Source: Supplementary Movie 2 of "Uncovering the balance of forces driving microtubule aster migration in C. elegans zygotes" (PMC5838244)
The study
The authors track pronuclei and centrosomes in 3D in one-cell C. elegans embryos, with different pools of the motor dynein depleted, to work out the forces and drag acting on microtubule asters.

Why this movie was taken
It shows a zyg-12(ct350) goa-1/gpa-16(RNAi) embryo, depleted of dynein at both the nuclear envelope (zyg-12) and the cell cortex (goa-1/gpa-16), so that any remaining forces on the asters can be examined. Single panel: a single-plane DIC image with tracked positions overlaid. Green dots: centrosomes, detected with GFP::TAC-1 (z-projected positions; the movie description calls them blue and red dots, but they are green in the frames). Blue circle: female pronucleus, starting on the anterior side. Red circle: male pronucleus, starting on the posterior side. Black crosses: pronuclear centers (z-projected). One stack every 12 s; the clock runs from -165 to 147 s, with time 0 a reference point assigned afterwards by the authors. Scale bar 10 µm (value from the paper's figure legend).

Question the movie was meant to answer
Without nuclear and cortical dynein, do the centrosomes and the two pronuclei change position along the embryo, and if so, how does their speed vary over time?

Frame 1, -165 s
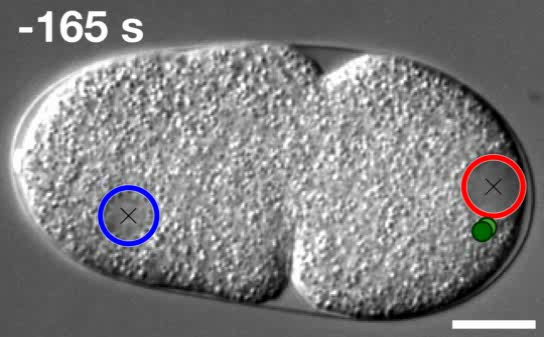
This is a one-cell C. elegans zygote shortly after fertilisation, holding a female pronucleus toward the anterior, a sperm-derived male pronucleus at the posterior, and two centrosomes that nucleate microtubule asters. In wild type, dynein on the nuclear envelope and at the cortex helps separate the centrosomes. Envelope dynein, anchored by ZYG-12, also holds centrosomes to the male pronucleus and draws the female pronucleus along microtubules toward them, and the asters then carry the joined pronuclei to the cell centre. Here both dynein pools are disabled, so any directed aster movement must come from something else, such as dynein hauling organelles through the cytoplasm, microtubules pushing on the cortex, or cytoplasmic flow.

The zygote is still before pronuclear meeting: the pronuclei lie about 44 µm apart, the male one almost against the posterior cortex. Actomyosin contraction has drawn in a deep pseudocleavage furrow near mid-cell, so the cortex remains contractile despite the depletions. The TAC-1-marked centrosomes overlap in projection just off one side of the male pronucleus, rather than flanking it, consistent with failed separation, although a gap in depth would be hidden. The male pronucleus is a clear, granule-free disc and the female one is largely clear, with a few granules over it, so both envelopes are probably intact. A single frame cannot show whether anything is moving.

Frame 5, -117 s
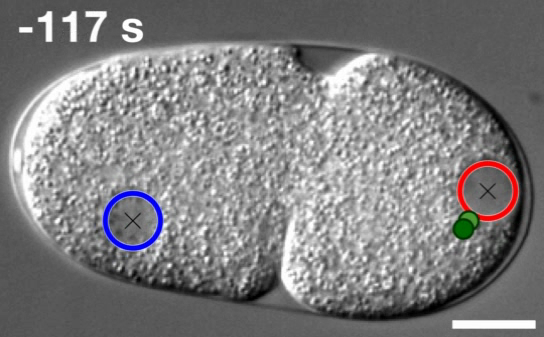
The centrosome pair now moves away from the posterior cortex toward the cell centre, showing that the asters can still travel with envelope and cortical dynein disabled. Over 48 s the TAC-1-marked centrosomes advance about 2.3 µm, roughly 3 µm/min, in uneven steps with no clear acceleration. The force probably comes from dynein hauling organelles inward along astral microtubules, or from microtubules pushing on the nearby posterior cortex; this interval cannot separate them.

The male pronucleus shifts only about 0.7 µm anteriorly, so the centrosomes shift around it toward its anterior side while staying close. It may be dragged through residual linkage or simply carried by cytoplasm. The centrosomes remain clustered, about 1 µm apart in projection, supporting failed separation. The female pronucleus drifts less than 1 µm, so fast attraction to the asters is absent. The pseudocleavage furrow persists, with one flank moving slightly anteriorly, so cortical activity and local flow remain possible contributors.

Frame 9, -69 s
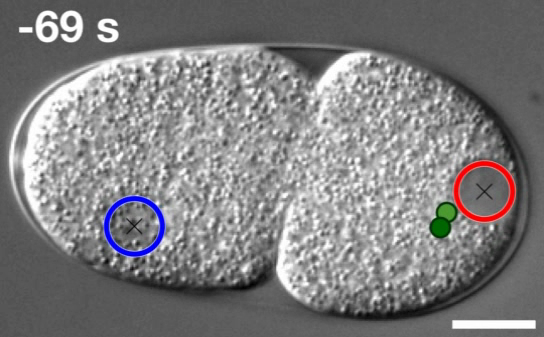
The centrosome pair keeps migrating toward the cell centre, and now clearly leaves the male pronucleus behind. The TAC-1-marked centrosomes advance about 2.8 µm in 48 s, mostly in the last two intervals, where speed approaches 5 µm/min against roughly 3 µm/min in the first two. The male pronucleus shifts less than 0.5 µm, so the projected gap between them widens, as expected when ZYG-12 no longer tethers centrosomes to the envelope. This weakens the idea of strong residual linkage.

Bulk flow is an unlikely main driver, because the cytoplasm moves the other way: the granules that can be followed in the interior ahead of the asters drift posteriorly at roughly 1-2 µm/min, while those beside the shallower furrow flank move anteriorly. This is the fountain-like pattern known from wild type, where anterior cortical flow drives an opposite flow inside [PMC7848089]. The asters gain speed while leaving the posterior cortex, which fits cytoplasmic dynein hauling organelles along lengthening microtubules better than cortical pushing, though pushing is not excluded.

The centrosomes also drift apart gradually, from about 1 to 1.8 µm in projection, so separation is weak rather than absent. The female pronucleus moves about 0.7 µm, mainly sideways. The furrow shifts anteriorly, consistent with continuing cortical flow.

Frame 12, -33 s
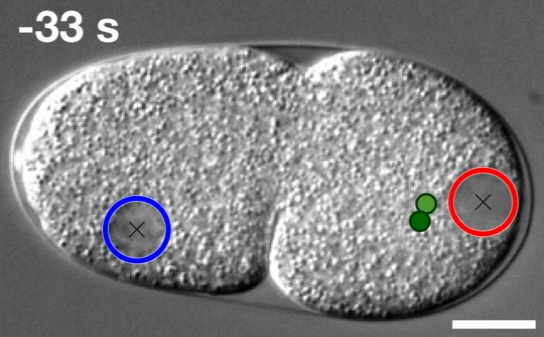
The asters keep migrating toward the cell centre at a sustained pace. The TAC-1-marked centrosomes advance about 2.6 µm in 36 s, with every step near 4 to 5 µm/min. In this viscous cytoplasm drag always matches the driving force, so a steady speed means that neither the force nor the aster's drag coefficient changes much here; cytoplasmic dynein hauling organelles remains the favoured source.

The pair also moves toward the long axis, whereas the male pronucleus stays posterior and slides about 1.2 µm the opposite way laterally. The gap from its edge to the nearer centrosome therefore widens to about 3 µm, further evidence against an effective tether or one shared flow carrying both. Centrosome spacing changes little, reaching about 2.2 µm in projection.

Both marked pronuclear outlines widen by about 0.9 µm while the female pronucleus hardly moves. Nuclear import across intact envelopes could contribute, but the female disc also clears of granules as it comes back into focus, so part of this rapid gain is probably optical. The furrow shifts anteriorly and one side becomes much shallower, so cortical contraction is probably relaxing there. The asters hold their speed meanwhile, arguing against furrow contraction as the driver.

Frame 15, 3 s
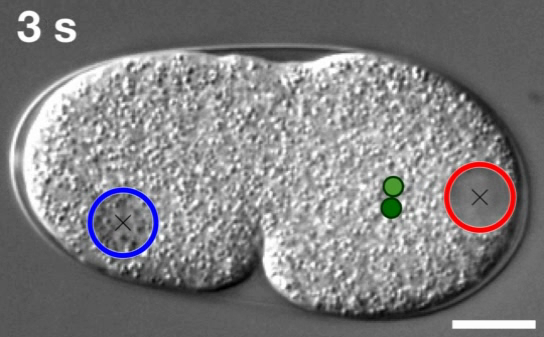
The asters speed up again on their way to the cell centre. The TAC-1-marked centrosomes advance about 4.1 µm in 36 s; their axial speed climbs from about 5 to 7 µm/min, so force is rising or drag per unit speed is falling. Longer microtubules ahead of the centrosomes could carry more dynein-hauled organelles, which remains the favoured explanation; cortical pushing should usually weaken as the asters leave the posterior cortex.

The male pronucleus shifts only about 0.7 µm, and the gap from its edge to the centrosomes roughly doubles to 6 µm. Centrosome spacing grows slightly to about 2.5 µm in projection.

The female pronucleus moves about 1.8 µm anteriorly, away from the asters, mostly in the last 12 s. Flow very probably carries it, because granules on its side of the anterior half move anteriorly then too, at about 4-5 µm/min, while those in the middle of the anterior half move posteriorly toward the asters. That inner movement could be return flow or organelle transport; as bulk flow it would oppose the asters. Granules again cover the female disc, as they did between -105 and -69 s, so it has probably left the focal plane rather than broken down. The pseudocleavage furrow becomes shallower while the asters accelerate, further weakening furrow contraction as their driver.

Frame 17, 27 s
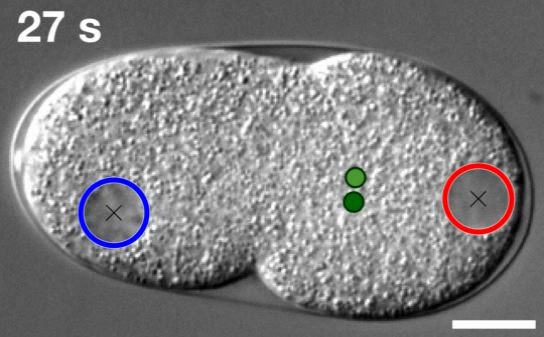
The asters now make their fastest run so far, covering about 4.6 µm in 24 s. Their speed jumps from about 7 to about 11-12 µm/min and stays similar over both 12 s steps, so strong force generation persists without nuclear-envelope and cortical dynein. Cytoplasmic dynein hauling organelles along long anterior microtubules remains the favoured source, though microtubule lengths are not visible.

The male pronucleus moves only about 0.3 µm, and the gap from its edge to the centrosomes widens to nearly 11 µm. The asters may meet less drag without this load. Centrosome spacing reaches only about 2.9 µm in projection.

The female pronucleus drifts about 1.6 µm anteriorly and toward the long axis, still not drawn to the asters. Granules beside it still stream anteriorly, so flow probably carries it. Its disc is clear again, supporting the view that it had merely left focus. The deep side of the pseudocleavage furrow retracts markedly, mainly in the last 12 s. The other side had flattened, and this side had begun to shorten, before the fast run, so relaxation and acceleration overlap and their order does not separate cause from coincidence. Too few granules can be followed near the asters to show whether flow helps them.

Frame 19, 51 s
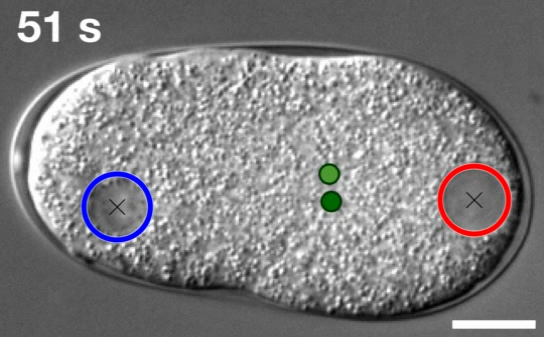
The asters pass their peak speed and slow while still short of the cell centre. The TAC-1-marked centrosomes advance about 3 µm in 24 s, at roughly 7 µm/min in both steps, down from 11-12 µm/min, and remain about 6-7 µm posterior to mid-cell. This fits a length-dependent cytoplasmic dynein pull: as anterior and posterior microtubule reach become more equal, net force should fall. Granules in the central anterior cytoplasm still move posteriorly, toward the asters, at about 4 µm/min in the last 12 s. Organelle hauling or return flow could both produce this, and as bulk flow it would oppose the asters. The male pronucleus shifts only about 0.5 µm, so renewed nuclear drag does not explain the slowing. Centrosome spacing reaches about 3.3 µm in projection.

The pseudocleavage furrow almost disappears as cortical contraction relaxes. As mid-cell fills out, the anterior cortex withdraws from the eggshell in the last 12 s. The female pronucleus reverses then, shifting about 0.7 µm posteriorly. It is probably carried by this shape change, although weak attraction to the approaching asters cannot yet be excluded.

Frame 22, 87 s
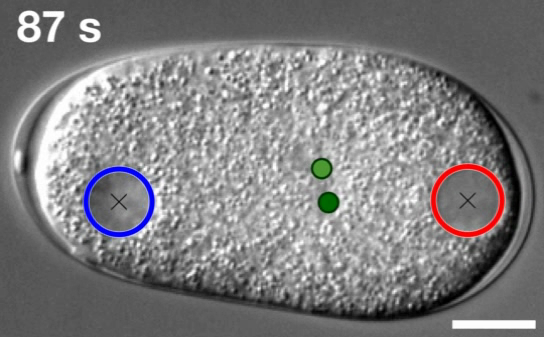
The asters nearly stop about 5.5–6 µm posterior to mid-cell, ending the fast migration. The midpoint of the TAC-1-marked centrosomes advances only about 0.6 µm in 36 s: speed falls abruptly from 7 to about 2 µm/min, then to almost zero along the axis in the last 12 s. Opposing forces on the asters probably now nearly cancel. Length-dependent cytoplasmic dynein pulling predicts slowing near the centre, but this abrupt stall short of it suggests another influence, such as changed microtubule reach. The central anterior granules that had been moving toward the asters also come nearly to rest after 63 s, so aster migration and this granule movement fade within about 12 s of each other; which one drives the other cannot be told.

The male pronucleus creeps about 0.8 µm anteriorly as the posterior cortex withdraws from the eggshell, keeping its centre near 17 µm from the midpoint of the asters. Cell rounding could therefore explain its shift and some remaining aster movement. The female pronucleus moves mainly sideways, about 0.6 µm, with little posterior progress, weakening the idea of attraction to the asters.

The centrosomes continue separating, from 3.3 to about 4.2 µm in projection, so separation can continue without centration. The pseudocleavage furrow is gone by 63 s.

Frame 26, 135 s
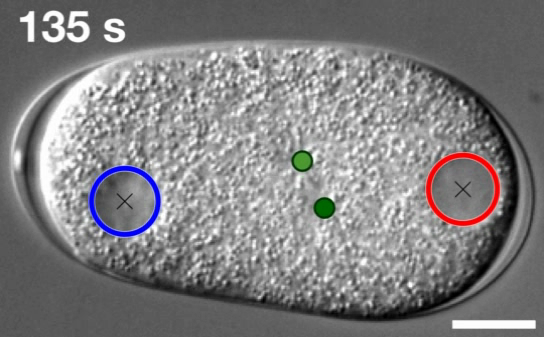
The centrosome pair mainly separates and tilts toward the long axis now, while centration continues slowly and fitfully. The earlier near-stop was only a pause: the midpoint advances about 1.4 µm in 48 s, briefly reaching 4 µm/min between 99 and 111 s, then stalls again by 135 s, about 4 µm posterior to mid-cell.

Projected spacing rises from 4.1 to 6.2 µm, about twice the previous separation rate. The leading centrosome does most of the moving, about 2.3 µm anteriorly, and its partner slips slightly posteriorly in the last 12 s. Opposed forces on the two asters therefore probably cancel for the pair. Each may be pulled outward by organelle-hauling dynein or pushed away from its partner; residual cortical pulling is also possible.

The female pronucleus shifts 0.7 µm posteriorly, matching further withdrawal of the anterior cortex, so attraction to the asters need not be invoked. The male pronucleus drifts mostly sideways, about 1.3 µm, still uncoupled nearly 18 µm away.

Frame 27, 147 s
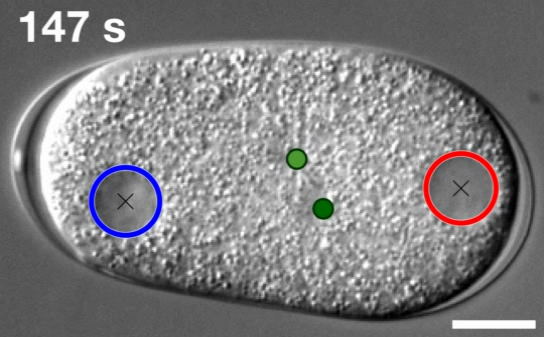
The asters creep forward again, slowly, so the stall at 135 s was another brief pause. The midpoint of the TAC-1-marked centrosomes advances about 0.4 µm in 12 s, roughly 2 µm/min, and ends about 3.5 µm posterior to mid-cell. The leading centrosome again moves most, about 0.7 µm anteriorly, and its partner barely shifts. Their projected spacing therefore grows from 6.2 to 6.7 µm, probably because each aster feels its own outward pull or the two push apart.

The pronuclei shift only about 0.1–0.3 µm and remain roughly 40 µm apart, having never met. Over the movie, the asters travelled about 22 µm without carrying the male pronucleus or drawing in the female one. Their speed rose from about 3 to 11–12 µm/min, then fell nearly to zero, with fitful creeping afterwards. Substantial centring force thus survives these depletions. Cytoplasmic dynein hauling organelles fits best, but the movie does not test it directly, and incomplete depletion remains possible.

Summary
In the wild-type zygote, dynein ties centrosomes to the male pronucleus, and the asters bring the pronuclei together at the cell centre. Here, with envelope and cortical dynein depleted, the TAC-1-marked centrosomes left alone. They set off at about 3 µm/min (-165 to about -93 s), held 4–5 µm/min until -33 s, reached 11–12 µm/min by 27 s, slowed to about 7 µm/min by 51 s and nearly stopped by 87 s. They then crept forward in bursts, ending about 3.5 µm posterior to mid-cell after roughly 22 µm.

The male pronucleus stayed posterior, its centre about 18 µm from the asters' midpoint at the end. The pseudocleavage furrow vanished by 63 s, and the cell then stood back from both ends of the eggshell. Cytoplasmic dynein hauling organelles probably drove the asters. Losing the nucleus may have reduced drag, but the peak speed does not show it: asters still carrying the pronucleus peaked near 10 µm/min over 24 s in the paper's control movie and 11 µm/min in its goa-1/gpa-16(RNAi) movie, with envelope dynein pulling too.

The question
Yes, the centrosomes change position strongly; the pronuclei hardly do. The -165, -69, 27, 87 and 147 s frames show the pair crossing from beside the male pronucleus almost to mid-cell, with a slow start, a peak near 15–27 s, then deceleration and fitful creeping. The male pronucleus drifted about 4 µm anteriorly over 312 s, partly with the withdrawing posterior cortex. The female pronucleus moved about 1 µm posteriorly by -45 s, 3 µm anteriorly by 39 s, then back, with almost no net axial change; the pronuclei never met.

The movie answers clearly for position and speed in this embryo, within 12 s sampling and projection. It answers only partly for mechanism: neither microtubules, dynein nor forces are visible, and one embryo cannot exclude incomplete depletion.

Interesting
Centrosome separation sped up after centration stalled. Projected spacing rose from about 4.2 to 6.2 µm between 87 and 135 s, so different forces may separate and centre asters. In the paper's control movie the centrosomes already stood more than 6 µm apart, flanking the male pronucleus, at the start. Partial separation is reported for this genotype [PMC10627822]. Moderately sure; a tilt in depth could mimic the speed-up. Test with 3D distances, and by cutting the microtubules between the asters with a laser.

The fastest aster run overlapped with furrow relaxation and with an anterior shift of the female pronucleus (-9 to 39 s). Granules beside that pronucleus streamed anteriorly then at about 3–5 µm/min, so flow probably carried it, while granules in the middle of the anterior half moved posteriorly toward the asters. Bulk flow ahead of the asters therefore opposed rather than pushed them, unless those granules were organelles being hauled. Moderately sure of the directions, since only a minority of granule patches could be followed. Test by tracking yolk granules at 1 s intervals, and in nop-1 mutants, which lack this furrow and have weaker cortical flow [PMC6053242].

Both pronuclei probably swelled, with marked diameters rising from roughly 7 to above 8 µm, although neither kept centrosomes nearby. Import may therefore not need attached centrosomes. Low confidence: the two marked sizes rise and fall together between frames, unlike in the two control movies, so focus or the marking method contributes. Test with a GFP import reporter and by timing envelope breakdown in each pronucleus, with and without centrosomal Aurora A.

